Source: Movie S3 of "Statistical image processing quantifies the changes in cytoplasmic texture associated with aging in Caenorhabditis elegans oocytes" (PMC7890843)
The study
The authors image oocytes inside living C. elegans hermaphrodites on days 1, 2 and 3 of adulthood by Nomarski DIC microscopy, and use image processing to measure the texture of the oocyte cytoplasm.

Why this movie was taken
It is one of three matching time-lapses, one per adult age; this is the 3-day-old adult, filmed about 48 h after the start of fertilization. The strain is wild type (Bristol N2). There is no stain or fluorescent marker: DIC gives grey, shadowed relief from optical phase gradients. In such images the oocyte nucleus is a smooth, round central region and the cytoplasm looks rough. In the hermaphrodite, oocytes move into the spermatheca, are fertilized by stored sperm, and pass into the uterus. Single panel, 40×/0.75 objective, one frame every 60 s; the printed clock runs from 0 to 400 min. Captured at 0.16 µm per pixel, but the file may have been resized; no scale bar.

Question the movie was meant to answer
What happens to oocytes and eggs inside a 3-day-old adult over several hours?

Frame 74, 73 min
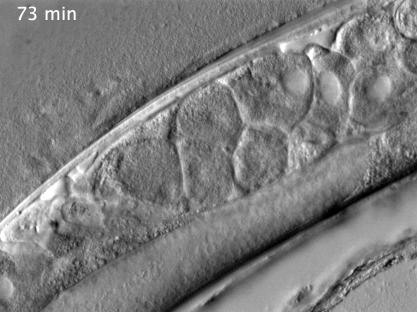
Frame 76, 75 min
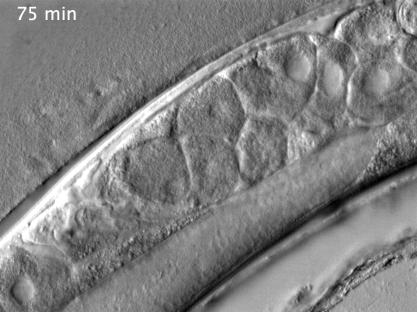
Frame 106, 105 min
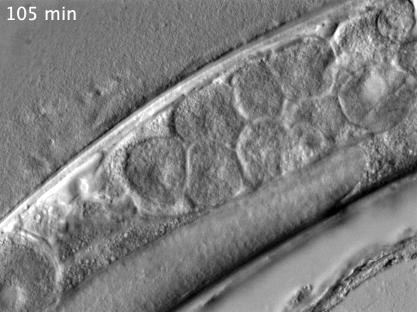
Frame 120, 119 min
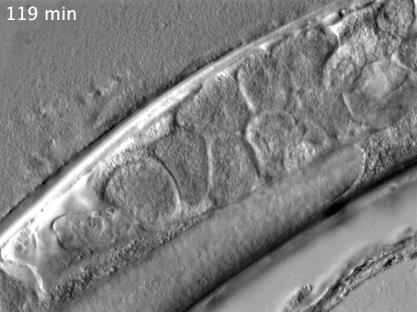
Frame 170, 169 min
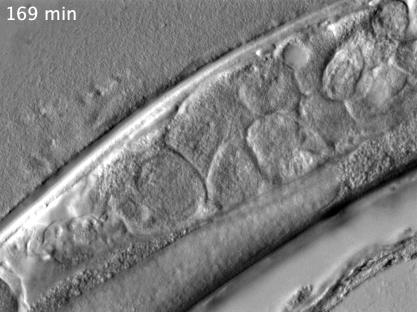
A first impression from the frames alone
Whole oocytes repeatedly lose their border within about two minutes of leaving the spermatheca. A sharply outlined oocyte is ejected at about 70 and again at about 159 min, and within 1-3 min only coarse granules remain around the older cell. At 305-308 min a granular rim again appears where a new rounded cell should be. Three of eleven deliveries failing at the same step points to the exit passage or to a weakness exposed there. Unfertilized oocytes are generally reported to survive the passage, so this is not the plain expectation of sperm depletion. Fertilization with a failed eggshell, a stiff valve, a fragile cortex or imaging stress could each explain it.

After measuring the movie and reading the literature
Some older-worm eggs burst while leaving the spermatheca
In one three-day-old worm filmed for almost seven hours, two of eleven eggs, and possibly a third, appeared to break open as they were squeezed from the sperm-storage chamber into the uterus, leaving coarse grains around the previous egg.

What cannot be tested comes first. This is one animal in one focal plane, with no marker for membrane, shell or sperm, so the cause is inference and a link to age is untested.

A young hermaphrodite squeezes its eggs out of the spermatheca whole; they then build shells and divide. In this three-day-old worm, eleven eggs were delivered in 400 minutes. Two visibly lost their outline and a third probably did.

In the first case a new cell meets its older neighbour along a sharp border at frame 71. One frame later the border is gone, and a coarse-grained rim soon wraps the older cell. Border contrast drops from 27 to 12, a level found where there is no border (maximum 17), before rising again to 17.5-22.8, probably on a neighbouring edge. In the second case, frames 160-170, the outline breaks into grains, but contrast only halves, from 57 to about 24-29, and overlaps intact deliveries (25.2-49.4, seven measured). In the third, frames 306-310, no separate outline is ever seen; afterwards there are the same two cells plus a new rim, and the measurement cannot decide. So one of three passes the numerical test.

The neighbour did not swallow a whole newcomer. Its hand-traced area is 2910, 3448 and 3093 square pixels in the first case, an 18% scatter, and 3511 and 3553 in the second. In both clear cases the egg was still partly in the spermatheca when last seen whole, so it broke during exit rather than after ejection. Pieces stay behind, but they also stay after intact deliveries, so they are weak evidence.

Soft, poorly shelled eggs tearing at the exit is the likeliest reading. Cells here pack into polygons and none examined was seen to cleave, unlike Day 1. Sperm shortage, a shell fault, a stiff valve and hours of mounting with serotonin are not separated. Published work says oocytes of spe mutants survive passage, which argues against lack of sperm alone. No clear case was found in the Day 1 or Day 2 movies, but these were sampled and late Day 2 is poorly focused.

The source paper mentions Day 3 eggshell errors, citing this movie, without describing rupture. Crushing at this exit is known in pezo-1 mutants, and rupture in transit in egg-1 egg-2 mutants. A limited search found no such report for ageing wild type. This is a probable single-animal example of a known failure.

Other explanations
1. Intact but flattened or out of plane: about 15% for events 1-2, about 35% for event 3. For: one focal plane, no z-stack. Against: in-focus coarse grains fill the place, the rim in event 1 lasts over 40 min, no extra cell returns to view.
2. Fusion with the older cell: about 5% for events 1-2, not excluded for event 3. Against: older-cell area 2910/3448/3093 and 3511/3553 px2, though hand-traced.
3. Why weak: fertilized with failed shell versus unfertilized, cannot be separated. Authors' wording and egg-1 egg-2 favour a shell fault. Longer delivery spacing (12-18 min at first, later about 37-63) and single nuclei lean to sperm running out (inference), but PMC7340503 states that oocytes of spe mutants survive transit.
4. Stiff or incompletely opening valve: about 25% as a contributor; untested. Eight of eleven pass whole, some after a failure.
5. Mounting (nanoparticles, serotonin, agarose pad) over 400 min: about 35% as a contributor; untested. S1, filmed as long, looks clean in sampled frames only.
6. Old uterine debris moving: about 5%. Present from frame 1, but does not explain a bordered body vanishing.

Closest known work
NEAREST: PMC7340503 (opened at passages): pezo-1 mutants; oocytes crushed on exit through the sp-ut valve, ooplasm collects in the uterus, filmed live. Same step and outcome; mutant, with wild type as normal control. What is left as new: a single wild-type Day 3 animal doing this in some deliveries and not others.
PMC13042291 (opened at passages): egg-1 egg-2 mutants; fragile eggshells, oocytes rupture in spermathecal transit. Same outcome; mutant.
PMC5998035 (opened at passages): ageing wild type; unfertilized oocytes enter the uterus and form tumours; rupture at exit not described in the passages read.
PMC7890843 (source): same movie, eggshell errors stated, rupture not described.
PMC10755168 (abstract only) and PMC2585808 (abstract only): related reproduction and oocyte-ageing work; no rupture in what was shown.

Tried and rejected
Frame difference is dominated by body and gut movement and does not mark ruptures. Granularity maps are swamped by cuticle and edges, and the ROI percentiles barely change, so this gave no support. Interface tracking separates event 1 only; it slides onto neighbouring edges and does not separate events 2 and 3 from intact deliveries. Whole-cell fusion not supported for events 1-2 by hand-traced area. Not run: blind tracing, area tracing of intact deliveries, full scoring of S1 and S2.

